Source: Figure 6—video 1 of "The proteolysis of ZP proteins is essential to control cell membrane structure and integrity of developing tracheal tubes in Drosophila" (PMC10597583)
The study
The authors ask how growing tracheal tubes in Drosophila embryos balance the apical cell membrane against the extracellular matrix in the lumen. They study two zona pellucida (ZP) domain proteins, Piopio (Pio) and the giant matrix protein Dumpy (Dpy), and the transmembrane serine protease Notopleural (Np).

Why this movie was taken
It is a fluorescence recovery after photobleaching (FRAP) experiment in the trachea of a live Np mutant embryo at stage 16, when tubes lengthen; a matching wild-type movie exists. Both proteins are tagged at their own genes: Dpy::eYFP (green) and mCherry::Pio (magenta). Panels, left to right: merge, Dpy::eYFP, mCherry::Pio. The white box marks the area bleached with a 405 nm laser for 20 s. The clock in the middle panel runs from 0 min (before bleaching) to 56 min; confocal stacks were taken every 2 min, and embryo movement was corrected by hand. Scale bar 10 µm according to the caption (the related figure gives 5 µm for its overviews).

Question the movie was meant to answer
Without Np, does the signal of either protein return to the bleached area, and if so, where and how soon?

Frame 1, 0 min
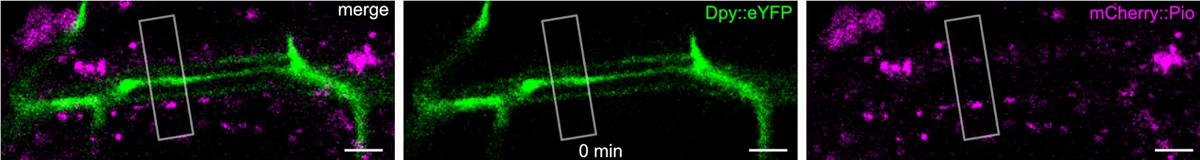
The tracheal dorsal trunk is an epithelial tube whose cells face a lumen filled with secreted matrix. Dumpy, a giant ZP protein, builds an elastic luminal cable. Pio, a smaller ZP protein made with a transmembrane anchor, is thought to help couple that matrix to the apical membrane. In vitro, the protease Np cleaves Pio within its ZP domain (PMC6331135). In the tube this would free Pio into the lumen, probably letting the coupling yield as apical membrane expands and the tube lengthens at stage 16. This embryo lacks Np, so that release should be impaired.

Before bleaching, Dpy already forms a continuous core through the lumen, concentrated near the side-branch junctions and narrow between them. Fainter Dpy lines run alongside this core. They probably are the peripheral Dpy shell described at the edge of the lumen in fixed late stage 16 embryos, which Np mutants also form (PMC6331135). Pio shows no comparable luminal cable. It appears as scattered puncta, many in rows flanking the tube, which fits vesicles or apical-membrane pools, though this resolution cannot separate them. The large Pio patches away from the tube cannot be assigned to a tissue here.

The box crosses the Dpy core and a bright Pio punctum. Once it is bleached, returning signal would mean new secretion or movement from neighbouring regions, whereas lasting darkness would indicate a stable, slowly exchanged pool.

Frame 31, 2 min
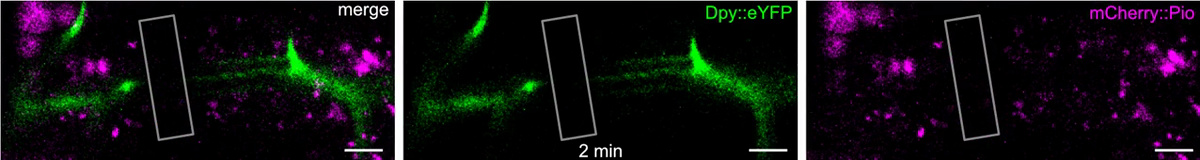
The laser has switched off the fluorophores across one stretch of the dorsal trunk, but it has probably left the tube and its matrix in place. While the clock still reads 0 min, both the Dpy core and the fainter lines beside it disappear in the box, and the bright Pio punctum is reduced to faint specks. The Dpy swelling and branch junction on either side do not visibly recoil, which argues against a cut cable.

Dpy has not returned by 2 min. The unbleached core neither slides nor diffuses visibly into the gap, as expected for a large, crosslinked polymer. Dpy also dims just outside the box, probably from scattered bleaching light, so the neighbouring reservoir is partly depleted too.

Pio also shows no clear return, and the faint residual specks have largely gone. Outside the box, Pio puncta change position and brightness within these 2 min. That fits moving vesicles, although a focus shift could contribute. Two minutes is too short to judge new secretion.

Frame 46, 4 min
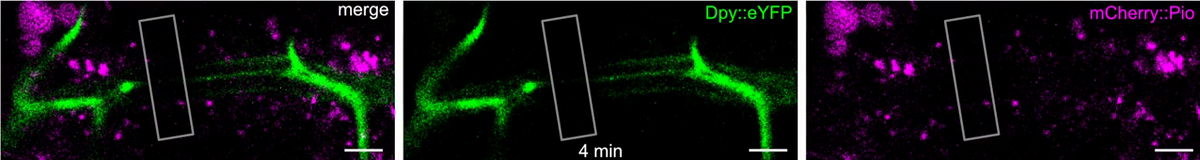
The Dpy matrix in the bleached stretch is still almost dark at 4 min, and the flanking lines have not returned. A barely visible thread, about 3% as bright as the core before bleaching, now marks the old core position. Outside the box, Dpy looks brighter and sharper along the dorsal trunk and in the side branches. Because this happens within one 2 min step, even far from the bleach, the matrix has more likely come back into focus than been enriched by new secretion, and the thread could be incompletely bleached core coming into focus too. The core next to the box behaves differently: it lost most of its signal with the bleach itself, while the clock still read 0 min, and remains weak for about one box width toward the fork although the tube is now sharp. Stray bleaching therefore spread beyond the box, and its graded edge has not evened out, which argues that Dpy neither slides nor diffuses in quickly.

One distinct Pio punctum, roughly 40% as bright as the one that was bleached, lies inside the box near that old position, and another sits on the opposite edge. They could be vesicles arriving from unbleached cytoplasm or coming into focus, but single spots at one time point are not recovery. The row of Pio puncta beside the tube now resolves into three spots, through vesicle movement or the same focus change.

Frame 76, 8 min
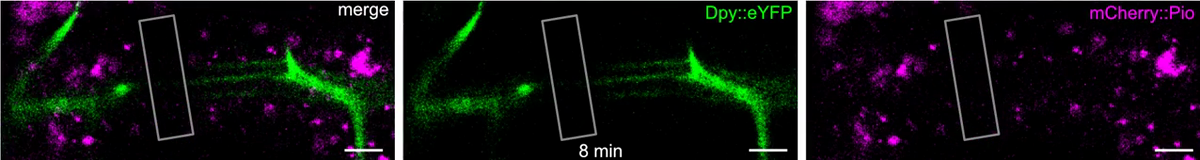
Eight minutes on, neither protein has refilled the bleached stretch. The Dpy flanking lines still stop near the box, and only the faint thread, about 4% of the original core, crosses it. Bright core is not creeping inward from the ends, so diffusion and sliding along the cable are very slow on this timescale. New Dpy secretion, if any, remains close to detection. On one side of the gap, the core is dimmer while its swelling beside the box stays bright; a tilt or focus shift explains this better than rapid matrix loss, because the large Pio patches nearby fade too.

Pio outside the box is far less static. The three spots beside the tube at 4 min have become a looser cluster with one bright punctum by 8 min, while other puncta appear or vanish. The 6 min image is largely a blend of the 4 and 8 min images, so it cannot show how they changed in between. Vesicle traffic probably contributes, but focus changes prevent tracking individual vesicles. The Pio punctum inside the box at 4 min has gone, so it was not the start of recovery. With puncta this sparse, an empty box does not yet show that Pio delivery has stopped.

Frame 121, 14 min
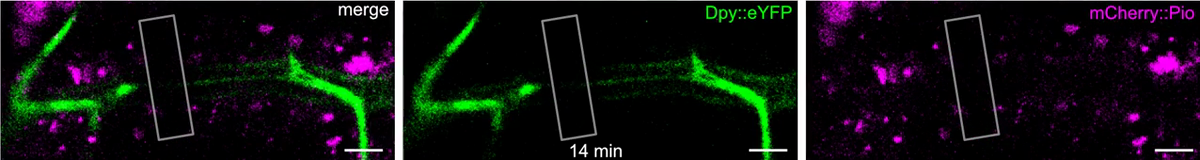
The bleached stretch still has no rebuilt Dpy matrix at 14 min: the flanking lines do not cross the gap, the unbleached ends have not crept inward, and the thin thread in the core's old position is still only about 3-4% of its original brightness. Because that trace does not build up, Dpy behaves as an essentially immobile polymer on this timescale, with little or no new secretion. The core on one side of the gap sharpens at 10 min, fades at 12 min and is bright again at 14 min. Matrix could hardly be lost and remade that fast, so this supports the focus explanation for its dimming at 8 min.

Pio also shows no convincing return, only sparse specks in the box at noise level. Elsewhere its clusters regroup from one time point to the next, probably through vesicle traffic plus focus changes. One small punctum just outside the box, however, is clear from 10 min and stays in place through 14 min without entering. Some Pio may thus sit in a slow or tethered pool, though a single punctum cannot show whether it lies in a vesicle or at the membrane.

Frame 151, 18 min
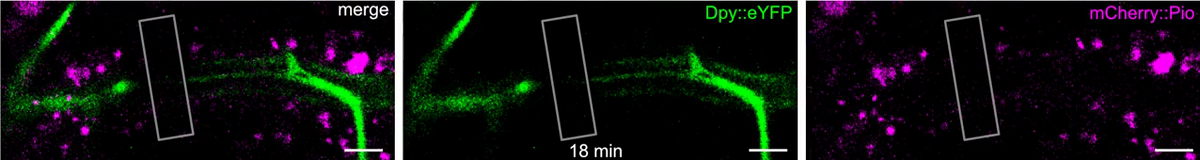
Eighteen minutes in, Dpy still shows no rebuilt core or flanking lines across the bleached stretch, only the same faint thread at a few percent of the original core, and its unbleached ends have not moved inward. The matrix cable still looks essentially immobile, with little or no new Dpy secretion. The core on the branch side where it faded before dims again at 16 and 18 min, while the opposite junction stays bright; a local focus shift still explains this best.

Pio remains the more changeable protein but has not refilled the box. Its cluster beside the tube condenses at 16 min and splits by 18 min, and two puncta that appear just outside the box at 16 min have faded by 18 min. Pio puncta also overlap the dimmed Dpy core, one at 16 min and two at 18 min. They probably lie in cells above or below the lumen as the focal plane shifts, so they are not good evidence of released luminal Pio.

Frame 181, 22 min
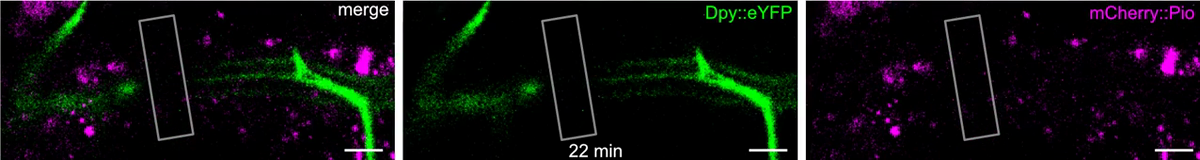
Dpy in the bleached stretch is still not replaced at 22 min, as expected for a stable, crosslinked matrix with little detectable new secretion. The swelling on one side of the gap and the branch junction on the other shift slightly in the same direction by 22 min, and their spacing stays about the same. The tissue has therefore moved as a whole: the swelling's apparent approach to the box is not cable sliding, and the gap shows no measurable stretch or recoil. The core on the swelling side fades at 20 min and partly returns by 22 min, again fitting a focus change.

Pio has not refilled the box either. Its cluster beside the tube becomes diffuse and the large patch changes shape, probably mainly through focus. One bright punctum below the swelling side has persisted since 16 min, so at least some Pio sits in a slow pool. It moves only about a third as far as the Dpy matrix between 20 and 22 min, so it is probably not attached rigidly to the cable. Nothing here reveals Pio released into the lumen.

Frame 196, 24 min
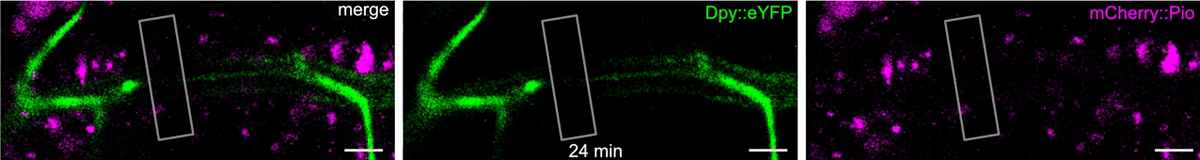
Dpy on the swelling side of the gap was there all along: its core, the side branch joining it and the swelling all become sharp and bright again within one 2 min step. Meanwhile, the core and the branch junction across the gap dim. Secretion could hardly add matrix to one side while removing it from the other this fast, so the tube has more likely tilted through the focal plane. The faint Dpy thread in the bleached stretch, almost lost at 20 min, is visible again at about 3% of the original core. It follows the focus of the swelling side and does not build up, which fits leftover unbleached core better than steady new deposition. With the swelling now crisp right up to its tapered end, the stretch beside it is otherwise empty, which strengthens the case that Dpy is neither sliding in nor substantially replaced.

Pio beside the trunk resolves into an elongated patch and several spots, probably through focus and some vesicle movement. The puncta that overlapped the blurred core are gone now that it is sharp, supporting a position outside the lumen. The bright punctum below the trunk persists, but a faint Pio haze at the box edge is too weak to call recovery.

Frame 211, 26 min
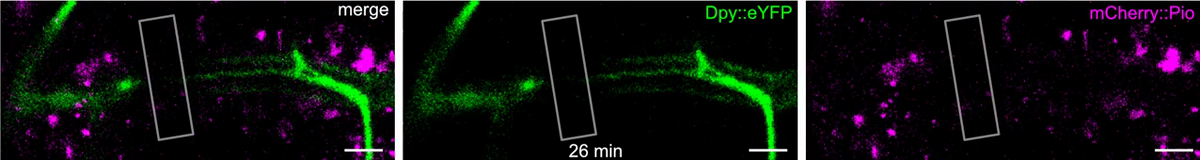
The Dpy matrix is still not replaced at 26 min, and the tube has tilted back through the focal plane. The branch junction and its forked core sharpen, while the core and side branch on the swelling side blur within the same 2 min. This is the reverse of the 24 min change, so it reflects focus rather than matrix turnover. With this side crisp, the core and the fainter lines flanking it can be followed separately toward the box. The flanking lines stop short of it, and the core continues only as the trace of about 3%. Both the luminal core and the probable outer shell therefore appear nearly immobile, with little or no new Dpy secretion.

Pio puncta overlap the edge of the core again just as it blurs, which repeats the 16–18 min pattern and supports their lying in cells outside the focal plane of the lumen. The elongated Pio patch beside the trunk becomes a loose cluster with one bright spot, through focus, vesicle movement or both. Pio in the box remains at noise level, with no sign of a diffuse luminal pool.

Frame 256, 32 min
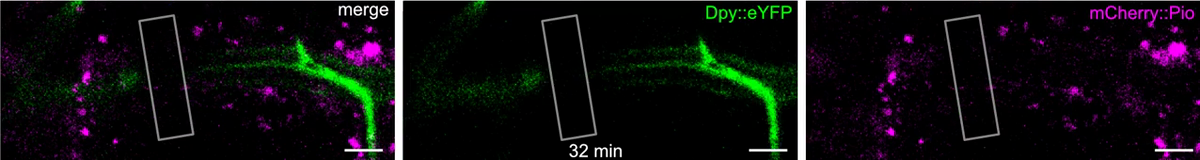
Half an hour after bleaching, the Dpy matrix still behaves as a fixed polymer: the flanking lines do not bridge the bleached stretch, and the bright ends beside it stay put. The swelling side fades at 28 min, returns with the same shape at 30 min and fades again at 32 min, while the branch-side core stays bright and its short fork dims only at 30 min. Matrix that reappears unchanged is moving through the focal plane, not being rebuilt. At 30 min, with both ends visible, the Dpy thread in line with the core is again only about 4% of the original signal, and it fades with the swelling side at 32 min. A trace that follows focus and does not grow is not rebuilding of the cable.

Pio puncta again overlap the blurred core at 28 and 32 min but largely not at 30 min, further support for a position outside the lumen. Two small puncta just outside the box at 28 min do not persist, and the large patch reshapes at each step. One weak Pio punctum also lies inside the box near its edge at 28 min, about a quarter as bright as the one bleached, but it is gone by 30 min. A single passing spot could be a vesicle or a focus change, so there is still no sign of recovery or of a released luminal pool, as expected if Np is needed for release.

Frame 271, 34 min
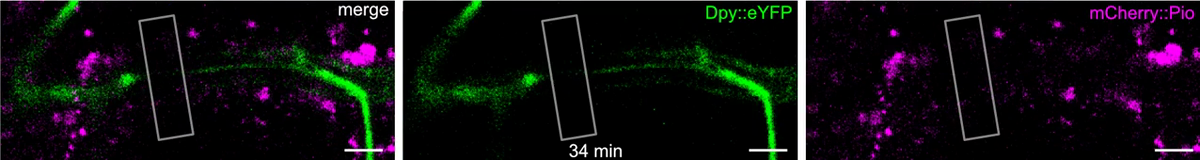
The Dpy matrix remains unreplaced at 34 min, and this time point tests that well because Dpy is visible close to both sides of the gap. The swelling, its core and its side branch return in their earlier shapes within one 2 min step, while the fork across the gap blurs, again fitting tilt rather than synthesis. The thin core line can be followed to the box and drops there to the same trace of about 3% seen before, so the matrix shows neither inward sliding nor a build-up of new Dpy.

Pio beside the trunk changes from a row of spots into an irregular patch with smaller puncta, through vesicle movement, focus or both. Small Pio puncta still overlap the core as it brightens, so the link I drew between overlap and blur is weaker than I suggested; their depth remains unresolved. One punctum near the box and another below the trunk persist, shifting only slightly, as a slow pool would. Pio shows no clear recovery in the box and no continuous luminal signal.

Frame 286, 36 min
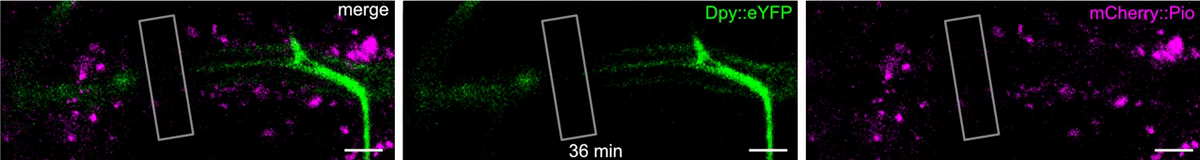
Dpy still shows no exchange into the bleached stretch at 36 min, and the side of the gap with the branch junction now gives a clear test. The short fork returns with its earlier outline and the lines flanking the core sharpen, while the swelling and its side branch blur. This is another tilt through focus, since new matrix could hardly appear on one side as it vanished from the other. Both the core and the flanking lines fade out before the box, so neither the luminal core nor the probable outer Dpy shell is creeping in.

Around the sharp junction, Pio lies mostly outside the flanking Dpy lines, as separate puncta and the large patch, while the core carries no matching Pio signal. That fits Pio held in or at the surrounding cells rather than free in the lumen, although vesicles and membrane cannot be told apart. Between the box and the fork, the bright punctum below the trunk has dimmed into a row of small Pio puncta along the lower flanking line, which could be vesicles or clusters at the apical side of these cells. Pio in the box remains at noise level.

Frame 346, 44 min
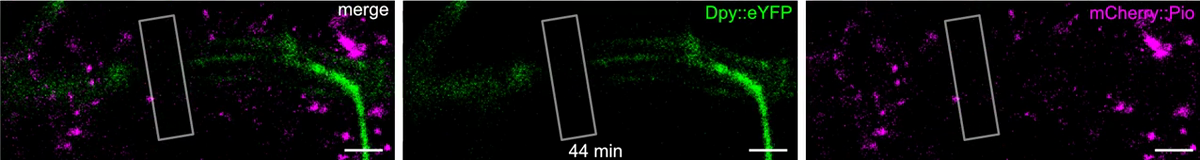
Dpy has still not been exchanged into the bleached stretch by 44 min. The swelling and its side branch return in their earlier form at 38 and 40 min, and the thin core line reaches the opposite box edge. A few Dpy specks at that edge at 40 min do not build up. From 36 to 44 min the swelling and fork shift together, first one way and then back, with their spacing nearly constant, so the tissue moves as a whole and the matrix neither slides nor detectably stretches.

At 42 min both sides dim together, so tilt alone, my earlier explanation, is not enough: the whole tube probably also drifts out of focus, perhaps with some imaging bleaching.

Pio's large patch splits, rounds up and elongates within minutes, through traffic, focus or both, while many flanking puncta fade. One Pio punctum straddles the box edge at 44 min. It could be a vesicle arriving from unbleached cytoplasm, but a single time point is not recovery, and there is still no luminal Pio signal.

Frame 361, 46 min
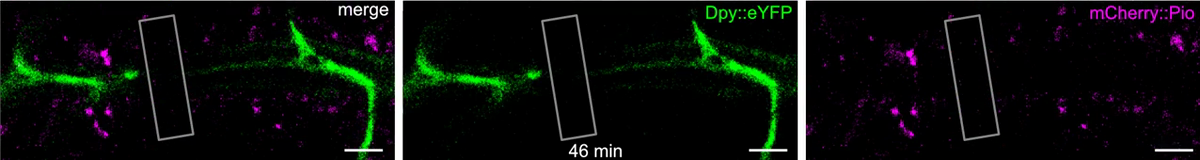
The Dpy matrix still shows no exchange into the bleached stretch at 46 min, now with both unbleached sides sharp at once. The swelling side and the fork across the gap regain their brightness within 2 min. Intact Dpy was therefore there at 44 min, and the joint dimming from 42 min was mainly a drift out of focus. The junction at the far end of the swelling side now appears as a compact Y rather than one long side branch, so a different depth of the tube is in view. The thin core between box and fork stays weaker than early in the recording, so some imaging bleaching remains possible.

The Dpy knob that ends the swelling side now lies almost against the box, but the core across the gap has shifted by about the same amount in the same direction. The tissue moved as a whole, so this is not cable sliding or regrowth.

The Pio punctum at the box edge has gone and was not the start of recovery. Pio across the whole field falls by about 40% in this one step, and the large patch shrinks to fragments, most simply because the plane left Pio-rich cells. An empty box is therefore a weaker test of Pio delivery from here on. Clusters reappear on either side of the swelling-side core, and Pio again flanks the Dpy core without filling the lumen.

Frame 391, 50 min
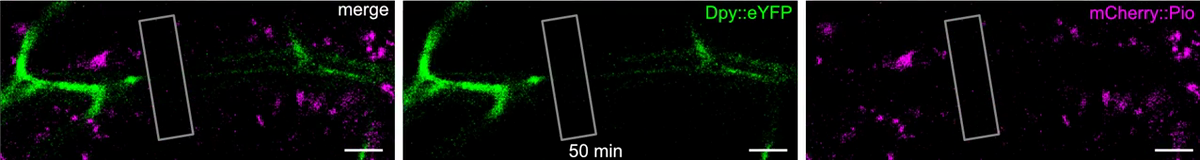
The Dpy matrix has still not been exchanged into the bleached stretch at 50 min, and the tube tilts through focus once more. The swelling-side core and its side branches brighten in steps at 48 and 50 min, while the fork, the core beyond it and the descending branch fade. The terminal Dpy knob now tapers almost to the box but does not enter. Its slightly longer tip is probably better-focused matrix rather than regrowth, and the few Dpy specks at the opposite edge at 48 min do not build up.

As the core beyond the fork thins and dims, the faint Dpy lines beside it change much less. That fits a cylindrical shell around the narrow core, which spans more depth; such a peripheral Dpy shell is known from fixed embryos, including Np mutants (PMC6331135).

Pio is mostly weak at 48 min, then bright clusters line the fork side of the trunk and the large patch beside the swelling returns, through focus, vesicle traffic or both. One small punctum lies just outside the box. Pio inside stays at noise level, with no luminal cable.

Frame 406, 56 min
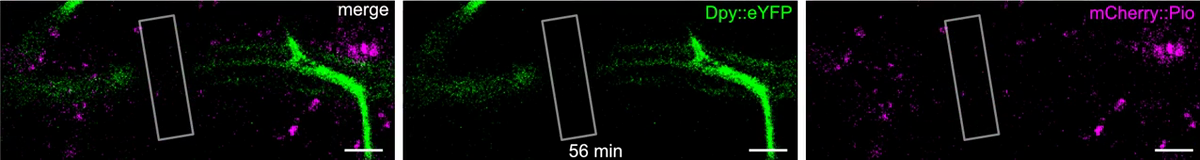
By 56 min, six minutes after the previous time point and the end of the recording, the bleached stretch has regained no more than a trace of Dpy, about 1% of the original core. The core beyond the fork and its descending branch return at full strength, while the swelling side blurs to a haze, again fitting tilt through focus rather than synthesis. With the fork side crisp, the Dpy lines flanking the core run toward the box and stop short. These lines were already partly visible at 50 min, when the core was weak, which supports a shell spanning more depth than the core. Dpy thus behaves as a stable polymer with little exchange for nearly an hour.

Pio clusters beside the swelling have faded and others appear around the descending branch, through focus, traffic or both over these six minutes. The box holds only isolated Pio specks, and the bright Dpy core carries no matching Pio. That fits impaired release without Np. However, Pio across the field is now only about a third as bright as at the start, so sparse Pio and drifting focus limit the test.

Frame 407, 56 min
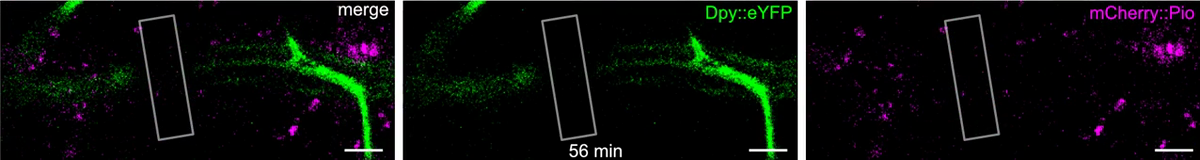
The system shows no further change: the clock still reads 56 min, and every Pio punctum, as well as the Dpy core and its flanking lines, is the same as before. Pio puncta regrouped at each earlier time step, so this identical pattern means the last time point is being repeated. It is not evidence that Pio traffic has stopped, and it adds no recovery time.

The answer for this Np mutant therefore stands as of 56 min. Apart from a trace in the core's old position that never built up, neither the Dpy core nor its flanking lines have returned in the bleached stretch, as expected for a stable matrix with little exchange or new deposition. Pio stays in scattered puncta outside the box, with no sustained recovery inside it and no visible luminal pool. In the matching wild-type movie, by contrast, diffuse luminal Pio largely returns within 2–4 min and puncta reappear in the box from 6 min. The difference is compatible with Pio remaining tethered without Np, but these movies do not show cleavage directly.

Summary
The tracheal dorsal trunk is an epithelial tube around a secreted matrix. Dpy forms an elastic core in its lumen, with fainter lines alongside that probably are its peripheral shell. Pio is thought to link matrix to membrane. In vitro, Np cleaves Pio's ZP domain (PMC6331135), which would free it. This embryo lacks Np.

At 0 min the Dpy core crosses the future gap, while Pio forms scattered puncta, one of them bright inside the box. Bleaching removes both signals there and, by stray light, much of the Dpy just outside. From 2 to 56 min the flanking lines do not return, and the core shows only a thread of at most about 4% of its original brightness, which comes and goes with focus and never builds up. The unbleached ends neither slide inward nor recoil. Dpy beside the gap repeatedly fades and reappears (sharp at 14 and 46 min, dim on the swelling side at 26, 44 and 56 min), which reflects tilt and drift through focus rather than turnover. Pio puncta regroup throughout, through vesicle traffic, focus or both, but build no luminal cable.

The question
Neither protein recovers appreciably within 56 min, so no recovery site or time can be given. For Dpy the answer is clear: the gap stays nearly empty at 14, 26, 44 and 56 min, even when the neighbouring matrix is sharp (both sides at 46 min). The matching wild-type Dpy also fails to recover and shows a similar trace, so Dpy immobility does not depend on losing Np.

For Pio the mutant differs from wild type. In the wild-type movie, Pio fills the lumen at several times the level of the surrounding tissue, and the bleached lumen returns from about 75% to 90% or more of the neighbouring lumen within 2–4 min; puncta reappear in the box from 6 min. In this mutant, luminal Pio is no brighter than the tissue even before bleaching. Only two weak puncta appear well inside the box, at 4 and 28 min, and neither persists; a box-edge punctum at 44 min is gone by 46 min. That fits release needing Np. However, Pio was sparse at 0 min, its field-wide signal fell to about a third by 56 min, focus drifted, this is one embryo of each genotype, and cleavage is not shown directly.

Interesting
1. Dpy lines flank the core, seen at 0, 14 and 26 min. A peripheral Dpy shell is known in fixed embryos, including Np mutants (PMC6331135), and these lines persist when the core leaves focus at 50 min, as a shell would. I am fairly confident of this identity. Cross-sections with an apical-membrane marker would show how close it lies to the cells.

2. The Dpy core between the box and the fork falls with the bleach itself, before focus changes: to about a tenth next to the box, with the loss fading out over roughly one box width. This graded edge never evens out, which is further evidence for an immobile polymer. My confidence is high for the stray bleaching and moderate for its persistence, because focus varies later. Full-stack intensity profiles and a narrower bleach would test it.

3. Some Pio puncta persist while others come and go (one near the box at 10–14 min, another below the swelling side from 16 to 34 min). They could be tethered membrane clusters or slow vesicles. The second moves less than the matrix when the tissue shifts at 22 min, so it is probably not fixed to the cable. My confidence is low, given the sampling and focus. Faster volumetric imaging with membrane and endosome markers, in both genotypes, would distinguish these.

